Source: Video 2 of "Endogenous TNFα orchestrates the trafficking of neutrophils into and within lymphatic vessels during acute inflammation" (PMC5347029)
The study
The authors use intravital confocal microscopy of the cremaster muscle in living, anaesthetised mice to follow how neutrophils interact with lymphatic vessels during inflammation, and test which signals and adhesion molecules matter.

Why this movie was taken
It is part of the basic description of neutrophil behaviour at lymphatic vessels after injection of the cytokine TNF (300 ng, intrascrotal). The mouse is LysM-GFP, so leukocytes, with neutrophils the brightest, are green. Red is a non-blocking dose of Alexa555 anti-LYVE-1 antibody, labelling lymphatic endothelial cells. It is a 3D reconstruction; for clarity one neutrophil is isolated from the other green cells as a computer-made surface (IMARIS), so the disappearance of other cells can be a display choice, and the viewpoint and zoom differ between the first and last frames. Recording began 2 h after TNF; the methods give one stack per minute. Scale bar 30 µm at lower left; the colour bar marked 'Time' has a moving pointer but no numbers.

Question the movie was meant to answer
What does an individual neutrophil do at the lymphatic vessel wall, and how do its position and shape, and the red wall near it, change over time?

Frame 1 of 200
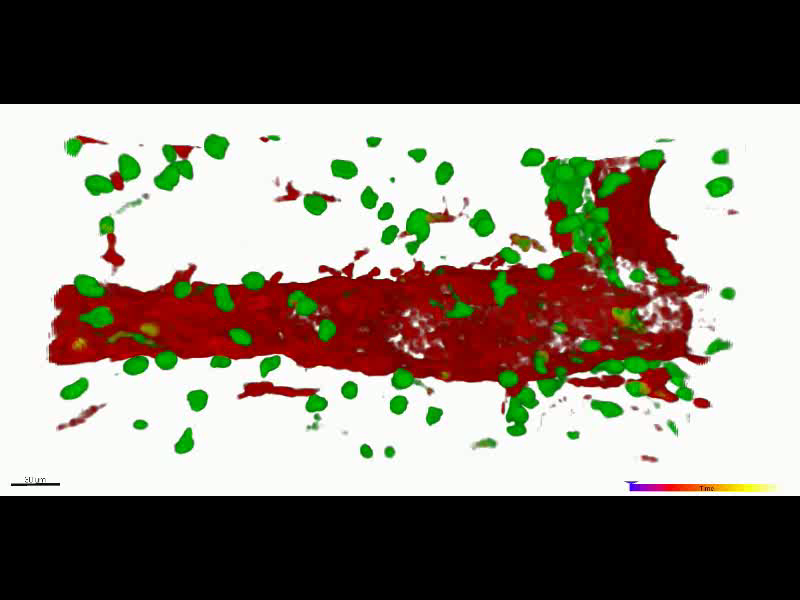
The tissue is mouse cremaster muscle about 2 h into a TNF response, when neutrophils have already left the blood and reached the tissue around a lymphatic vessel. LYVE-1 marks the vessel's endothelium, a trunk roughly 50 µm wide with a side branch near one end. In lymphatic capillaries generally, a thin endothelium with overlapping, flap-like junctions and sparse basement membrane takes up fluid and lets leukocytes enter. TNF activates endothelium and resident cells, which recruit neutrophils across venules. The experiment asks what one of these cells then does at the lymphatic wall.

LysM-GFP leukocytes, probably mostly neutrophils, are scattered through the interstitium and along the trunk, and crowd along one side of the branch down to its junction. Many are rounded, but several on the trunk are elongated or lobed, shapes that suggest crawling, though one time point cannot show movement. A few have GFP mixed with LYVE-1 signal, so they may lie within or behind the wall; this view cannot establish that they are in the lumen. Small isolated LYVE-1-positive cells outside the vessel are probably macrophages. The patchy gaps in the wall could reflect uneven labelling or rendering, so they are not evidence of openings made by neutrophils.

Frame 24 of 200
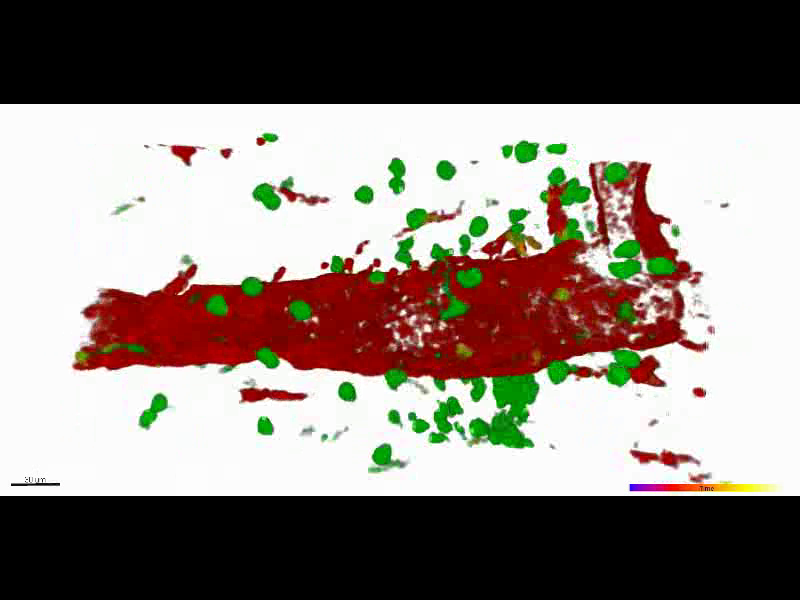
Two neutrophils on the trunk appear to slip beneath the lymphatic endothelium. The first, near the cut end, shifts roughly 15 µm along the wall while GFP-bright. Over about four time points LYVE-1 signal then mixes with it at one spot and its visible area falls to about a third. It stays there, mixed, for at least six more time points before the retreating edge of the field takes the site. A second cell, toward the branch, makes the same change a few time points later. A veil gained at a fixed site fits entry into or under the wall, though this view cannot place either cell in the lumen.

Opposite the branch, a short chain of cells thickens into a dense mass, about doubling beside the wall. This resembles swarming, in which, in other tissues, early arrivals release attractants such as LTB4; a venular exit could also supply it. Its outer part and satellites vanish and return together with a stationary LYVE-1-positive cell, so those changes are loss of imaged depth. The fall in scattered cells is partly the same effect, because fixed structures at the edge are lost too. One lobed cell with a thin process stays put, suggesting firm attachment. The branch wall alternates between patchy and solid, supporting a labelling or rendering effect.

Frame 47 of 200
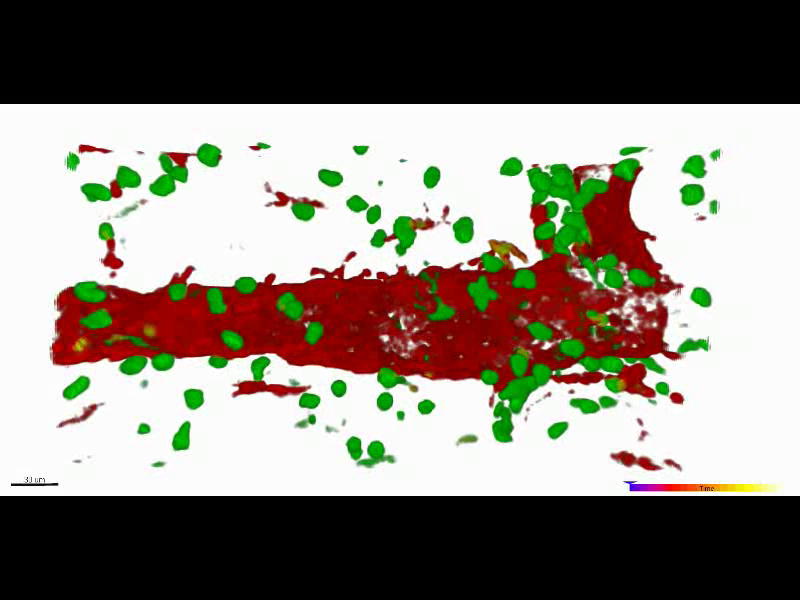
A mixed-signal neutrophil travels along the trunk away from the junction, covering nearly 40 µm in about 13 time points, roughly 3 µm per time point. It is faint for two or three time points midway, so its identity there rests on position. LYVE-1 signal overlies it throughout, as expected of crawling within or beneath the endothelium.

The neutrophil mass beside the trunk persists, and no dispersal is shown. Its part next to the wall holds its size until the last few time points, then thins by about a third and shows gaps between cells, which may be slight loosening. Its outer part disappears at the same time as a stationary LYVE-1-positive cell at a similar distance from the trunk, so that loss reflects tissue leaving the imaged depth, as happened in the previous interval. Elsewhere neutrophils shift through the interstitium on the branch side.

The sudden return of many cells, including the crowd along the branch, is not a new recruitment wave. The time pointer now sits at its start, the arrangement resembles the opening scene, and every cell then holds its position and shape, so the movie has probably restarted and is paused. The lobed cell with the thin process occupies the same site at both times, supporting lasting attachment.

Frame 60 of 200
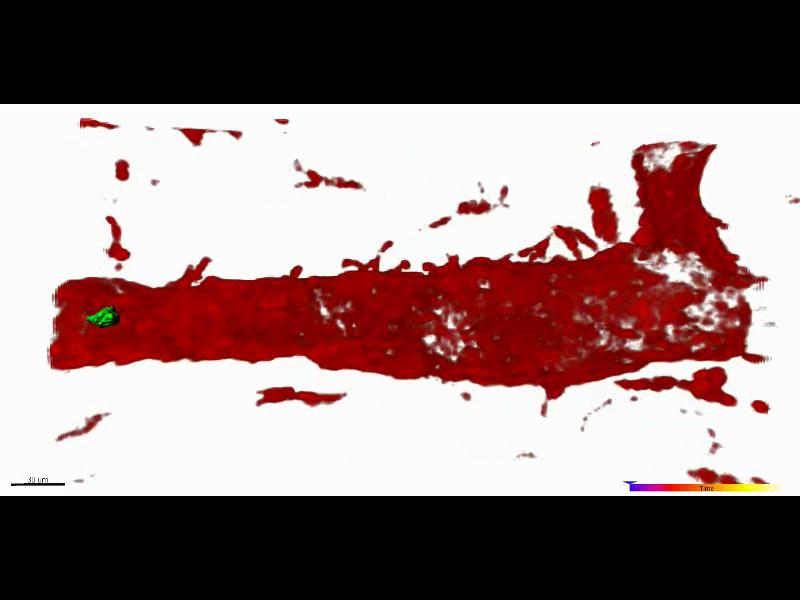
No tissue time passes here: the pointer stays at its start and the view only enlarges, so the abrupt loss of neutrophils is a display choice, not clearance. One neutrophil remains, on the trunk toward the end away from the branch, at a site held by a GFP-bright cell before. It is about 18 µm long, irregular and tapered at one end, which suggests a polarised, crawling or attached cell. LYVE-1 looks continuous around it, but this face-on view cannot tell whether the cell lies outside, within or inside the wall.

Without the crowd, an elongated LYVE-1-positive cell stands apart from the branch, so those neutrophils had occupied the space between them. Such cells are probably perivascular macrophages, and since macrophages can also express LysM-GFP, the mixed-signal cell outside the trunk near the junction may be one rather than a neutrophil. The wall's patchy areas persist away from the chosen cell, so they cannot be attributed to it.

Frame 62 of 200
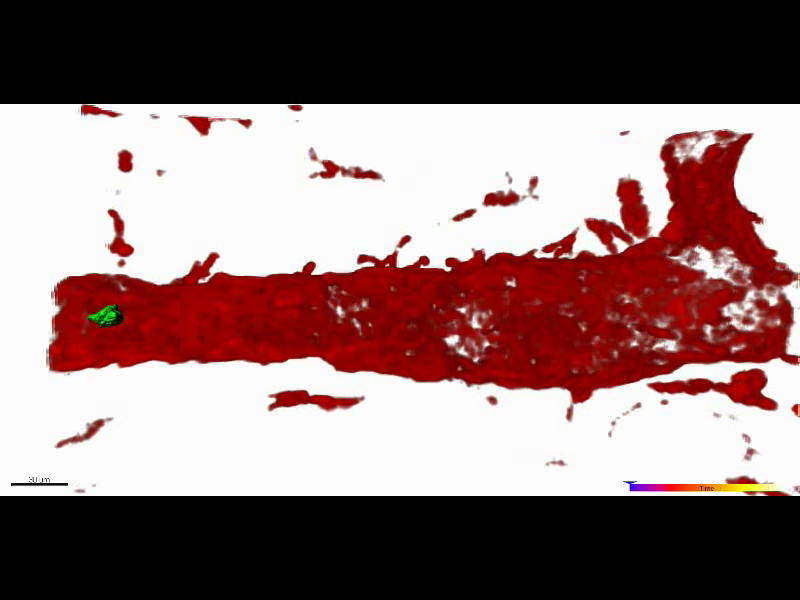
The system does not advance here: the time pointer stays at its start and the view only keeps enlarging, so this is still the same moment about 2 h after TNF. The chosen neutrophil holds the same tapered outline, the same length of about 18 µm against the scale bar, and the same place on the trunk wall. Because no tissue time passes, this stillness is not evidence of firm adhesion or arrest.

The LYVE-1-labelled endothelium and the probable macrophages beside it grow in proportion to the scale bar, so the vessel is not dilating. The patchy areas near the junction keep their pattern as they enlarge, so no gap is opening or closing there. The wall around the neutrophil still looks continuous from this face-on angle, and whether the cell lies outside, within or beneath the endothelium remains unresolved.

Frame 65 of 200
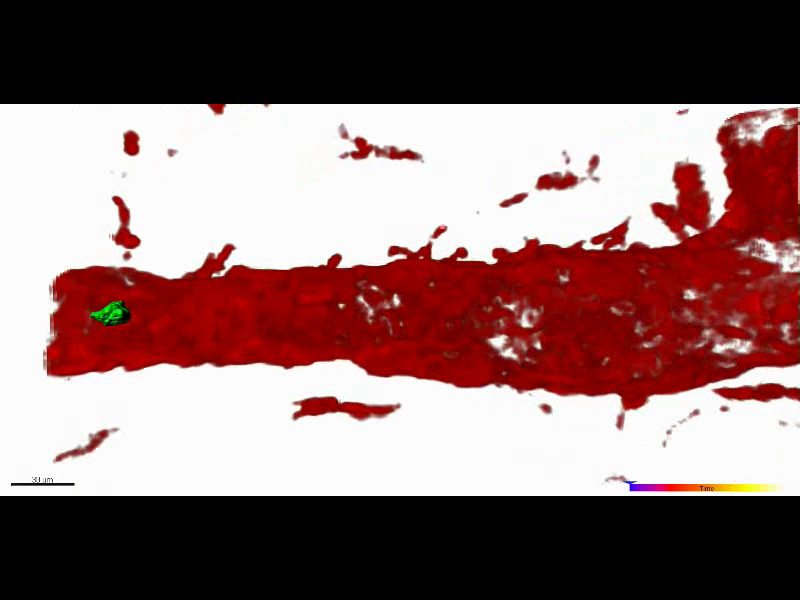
The tissue is still held at the same moment, about 2 h after TNF. The time pointer has not moved, and the chosen neutrophil keeps its tapered shape, its length of just under 20 µm and its place on the trunk wall. The trunk and scale bar enlarge almost together, so the lymphatic is not dilating.

The one relative shift is among the LYVE-1-positive cells in the angle between trunk and branch, probably perivascular macrophages. The shorter cells, previously separate from the tall one, now overlap its base. With time stopped, this is parallax from a slightly changing viewpoint, not migration or contact. It implies that these cells lie at different depths around the vessel, so their apparent closeness to one another or to the wall is not proof of touching. The same caution applies to the neutrophil, whose depth relative to the endothelium is still unresolved until the vessel is seen from the side or cut open.

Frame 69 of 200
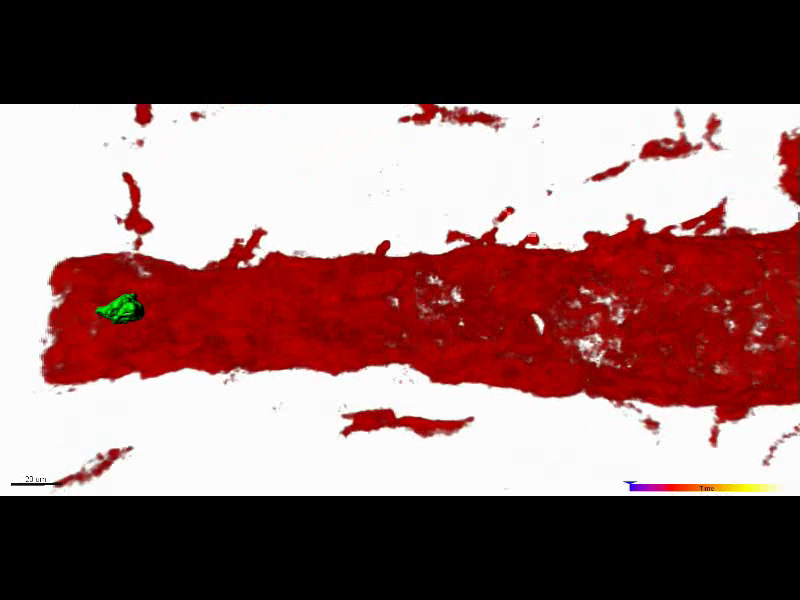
The tissue is still frozen at the same moment, about 2 h after TNF, because the time pointer has not moved. The chosen neutrophil keeps its place and tapered form, still about 20 µm long against the new 20 µm scale bar, so its slightly deeper profile reflects a tilting viewpoint rather than spreading or crawling.

The LYVE-1 wall appears to change around mid-trunk: the pale patches break into finer specks, and a crescent-shaped slit nearly 10 µm long emerges between two of them. With no tissue time passing, this cannot be a junction opening. It is probably thin or weakly labelled wall exposed by sharper rendering and the new angle. It also lies roughly 170 µm from the neutrophil, whose own surroundings remain continuous. That strengthens the earlier view that the patches are not openings made by neutrophils, though a pre-existing discontinuity in the endothelium cannot be excluded.

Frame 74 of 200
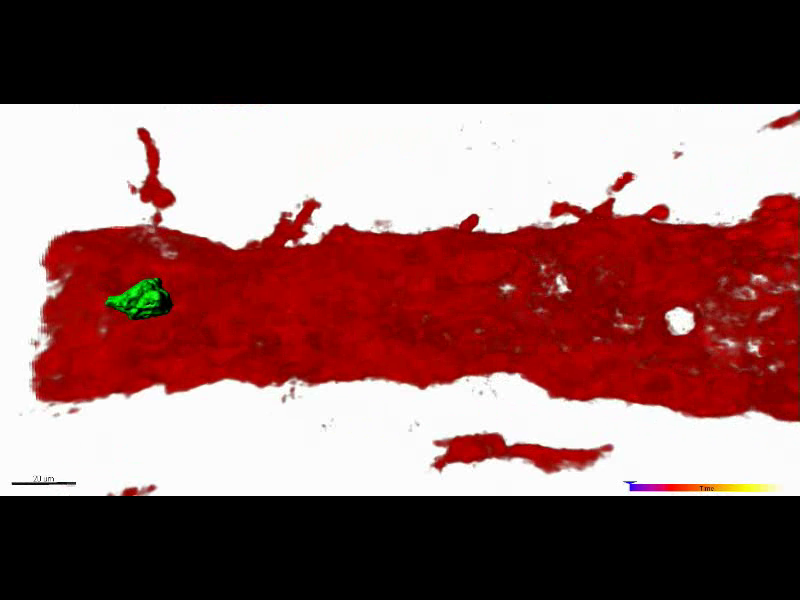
The tissue is still at the same moment, about 2 h after TNF, because the time pointer has not moved. The chosen neutrophil keeps its place and tapered form, about 20 µm long and 13 µm deep, and the trunk beside it stays just over 50 µm wide, so there is neither crawling nor dilation.

The slit in the LYVE-1 wall widens steadily into a round gap while keeping its roughly 10 µm length. With tissue time stopped, this is a fixed gap being turned toward the viewer, perhaps as gaps in the near and far walls line up, rather than an endothelial junction opening. Its sharp, round edge makes a discrete unlabelled gap more likely than the thin or weakly labelled wall I proposed earlier. It could be a true pore, a column of tissue crossing the vessel or a labelling hole. Still about 170 µm from the neutrophil, it cannot be credited to this cell.

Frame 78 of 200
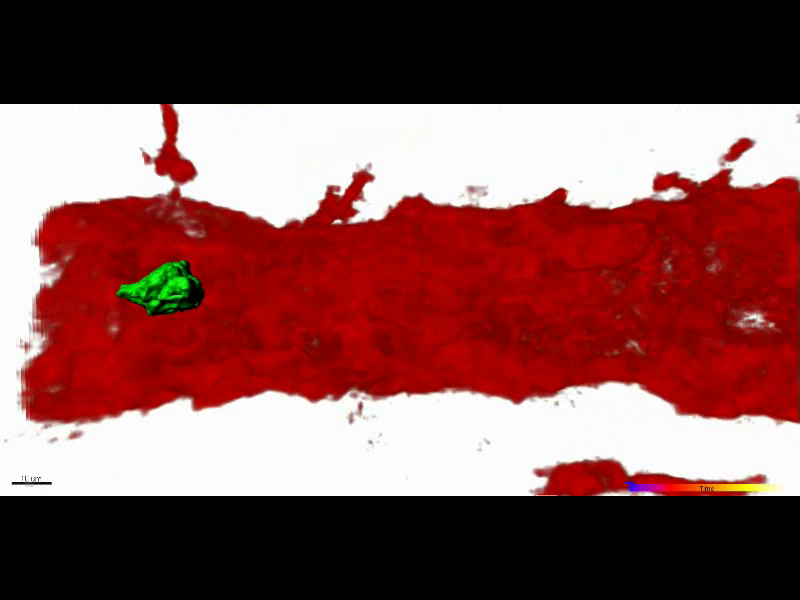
The tissue is still stopped at about 2 h after TNF, with the time pointer unmoved, so neither neutrophil nor endothelium has acted. The neutrophil remains tapered toward the cut end of the trunk, about 21 µm long and 13-14 µm deep, and the vessel beside it stays just over 50 µm wide. Its shape suggests polarity, but which end would lead cannot be read without movement.

The distant round gap gains a thin LYVE-1-positive strand reaching in from one side, then leaves the field of view as the view closes in on the neutrophil. With time stopped, the strand is probably deeper labelled material, such as the far wall or the gap's rim, coming into line rather than endothelium sealing a pore. Seeing the background through the gap means both walls lack signal along that line of sight, which fits aligned gaps or a tissue column crossing the vessel. The patches nearby also fade or brighten with angle, so their visibility does not report junction state.

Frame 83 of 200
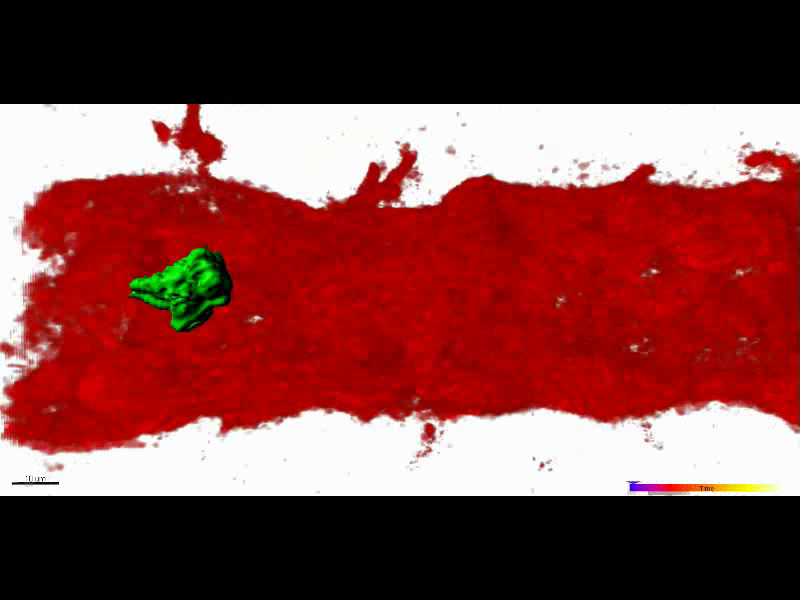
The neutrophil is now remodelling its surface: tissue time appears to have restarted, probably by only a minute or two. Its outline holds through most of the interval, then changes twice in quick succession. A lobe bulges and lengthens across the vessel axis, taking the cell from about 14 to 18 µm deep, while the tapered end splits into two short prongs. A perivascular macrophage-like cell also changes outline, so this is not simply a turning view. Such lobes are probably actin-driven protrusions, by which neutrophils elsewhere probe their substrate, though noise in the computed surface could exaggerate them.

The cell body has not clearly moved along the wall and its length stays near 22 µm, so it is probing rather than migrating. A LYVE-1-poor speck about 4 µm long appears beside its broad end. Similar specks appear far away as the rendering sharpens, so it is not yet evidence of an opening junction. The trunk stays close to 55 µm wide.

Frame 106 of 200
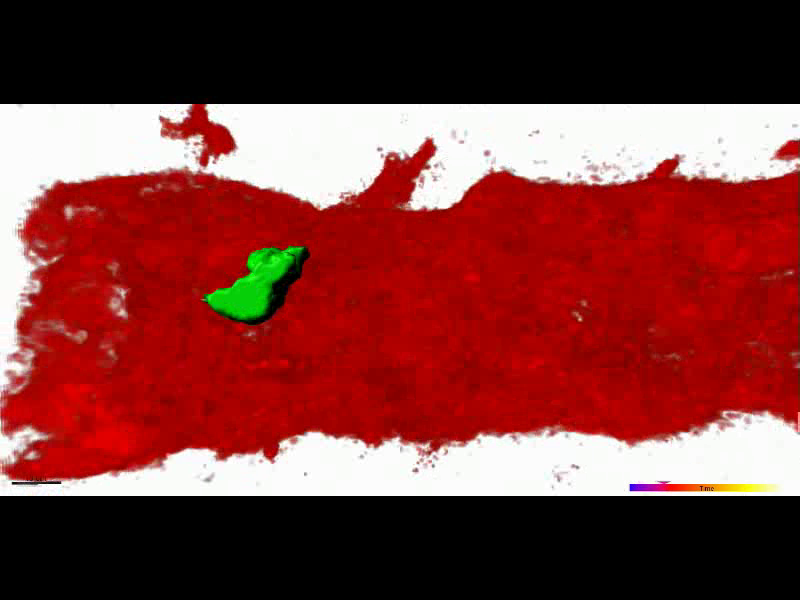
The neutrophil has switched from probing to crawling along the lymphatic wall, its body moving about 13 µm away from the trunk's cut end, relative to wall landmarks, in roughly a fifth of the recording. First it stretches to about 30 µm, trailing a thin tail. The broad end then advances while the tail shortens; the cell alternates between compact and elongated forms before turning obliquely across the vessel. This fits amoeboid migration, in which actin protrusion drives the front and myosin contraction retracts the uropod. The tapered end is therefore the rear, settling the polarity question left open earlier. Its slow progress and repeated reshaping suggest adhesive crawling rather than passive drift.

The cell now abuts the site of the LYVE-1-poor speck previously ahead of it, which could mark a weak point it is exploring. However, the speck fades and returns, as do patches elsewhere, so no junction opening or entry is shown. The smooth cell face may be a rendering limit rather than flattening against endothelium.

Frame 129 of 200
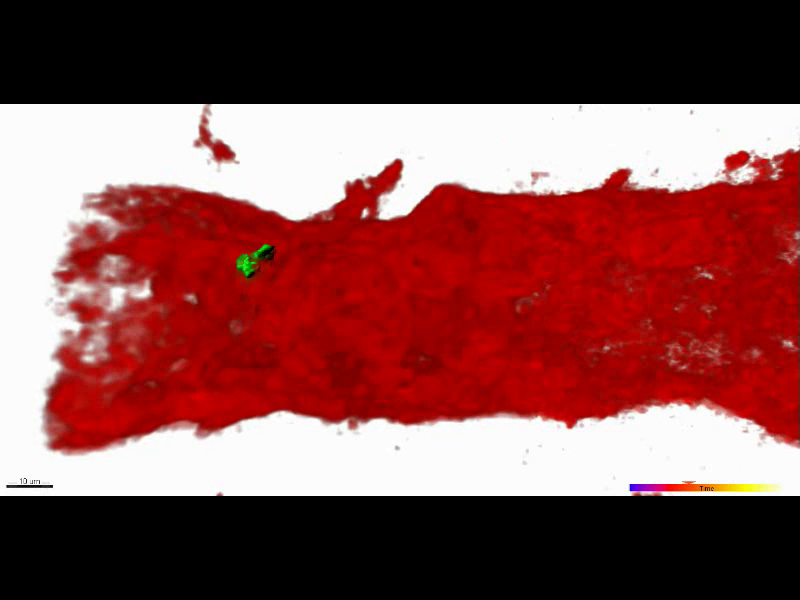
The neutrophil now appears to be passing into or beneath the lymphatic wall, from the outside inward. It first gathers in its tapered end and compacts to about 20 µm, with its crawl shrinking to a few micrometres. LYVE-1-labelled endothelium then veils the part nearer the vessel midline, and soon only two linked fragments, together about 10 µm across, remain exposed. Most of the burial takes about a tenth of the recording or less, and the fragments then hold still while the time pointer barely moves.

Progressive covering at a fixed site suggests squeezing through a narrow passage, probably between overlapping endothelial flaps, with actomyosin contraction driving the body through. In the opening overview a GFP-bright cell at this site took on LYVE-1 signal at about the same pointer position and remained there. That was the GFP signal itself, so a fault in the computed surface is an unlikely explanation. Arrival in the lumen is not shown. LYVE-1 closely borders the fragments, so no wide breach forms. The LYVE-1-poor speck I suggested might be a weak point lies over 10 µm away, so it is probably not the entry site.

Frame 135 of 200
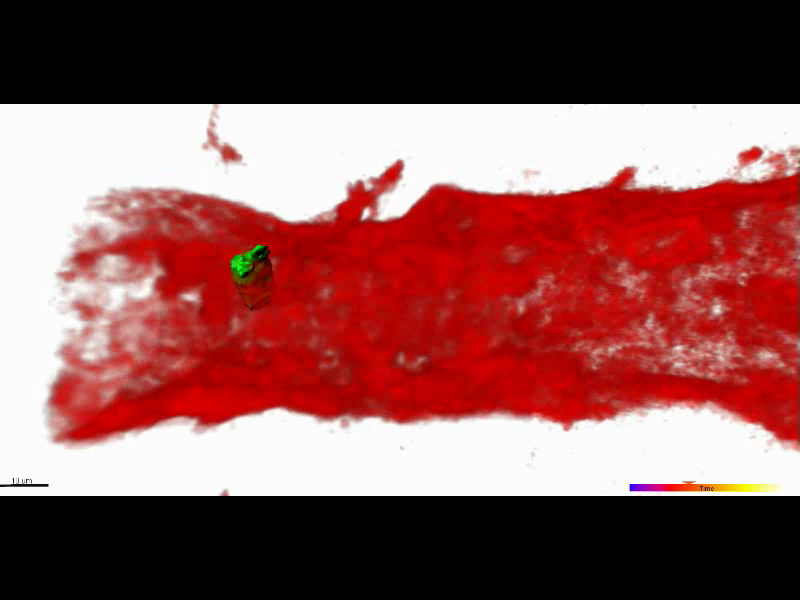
The neutrophil is caught partway through the lymphatic wall, with one end still outside and the larger part of its body beneath the LYVE-1-labelled endothelium. The time pointer does not move, so the cell is not backing out. The wall is being displayed as more transparent, with a slight tilt, and pale patches spread across the whole vessel at once, so they are not junctions opening.

As the wall thins out, a dim body gradually appears beneath the bright exposed end and extends toward the vessel midline, making a single cell about 14 µm long and 9 µm wide. This argues against cell shrinkage and shows that the two "fragments" are the exposed end of one cell. The sharp boundary between the bright and veiled parts fits a body straddling the endothelium, probably at a junction. Whether the buried part has reached the lumen or lies within or under the wall still needs a side or inside view.

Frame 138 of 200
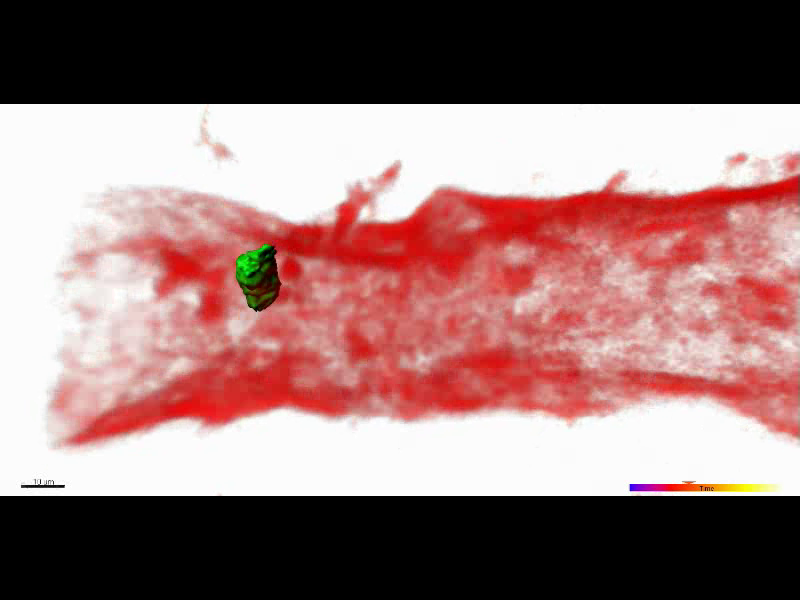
The neutrophil remains partway through the lymphatic wall at the same tissue moment, because the time pointer has not moved. As the displayed endothelium is made more transparent, the cell's buried part emerges as a solid continuation of the exposed end, giving one compact body about 15 µm long and 10 µm wide. The deep end keeps a faint LYVE-1 tint, consistent with endothelium still overlying it.

The cell shows no obvious hourglass waist where the exposed and veiled parts meet, only a shallow ridge. That weakens my earlier suggestion of a narrow passage: it may be slipping obliquely beneath a loose endothelial flap, although the computed surface or viewing angle could hide a constriction. The pale spot beside its deep end was already faintly present and clears with the whole wall, so it is not a new opening. Arrival in the lumen is still unproven.

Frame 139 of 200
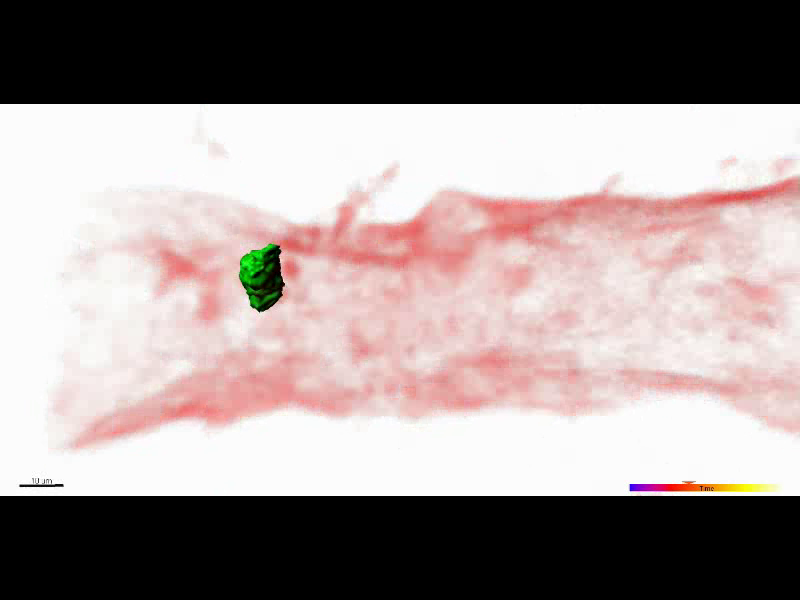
The neutrophil stays lodged partway through the lymphatic wall at the same tissue moment, because the time pointer has not moved. LYVE-1 signal pales along the whole vessel at once while its pattern is kept, so the wall is being displayed as more transparent and the endothelium is not shedding LYVE-1 or breaking down.

The cell keeps its compact form, about 15 µm long and 10 µm wide, and its deep end loses most of the LYVE-1 tint as the wall fades. That fits endothelium lying over this end, although label within the cell would fade in the same way. With the body fully exposed, only a shallow crease separates a broader outer part from a somewhat narrower deep part. This supports an oblique slide under a loose flap more than a tight pore, though surface smoothing could hide a waist. Seeing the cell through a faded wall does not place it in the lumen.

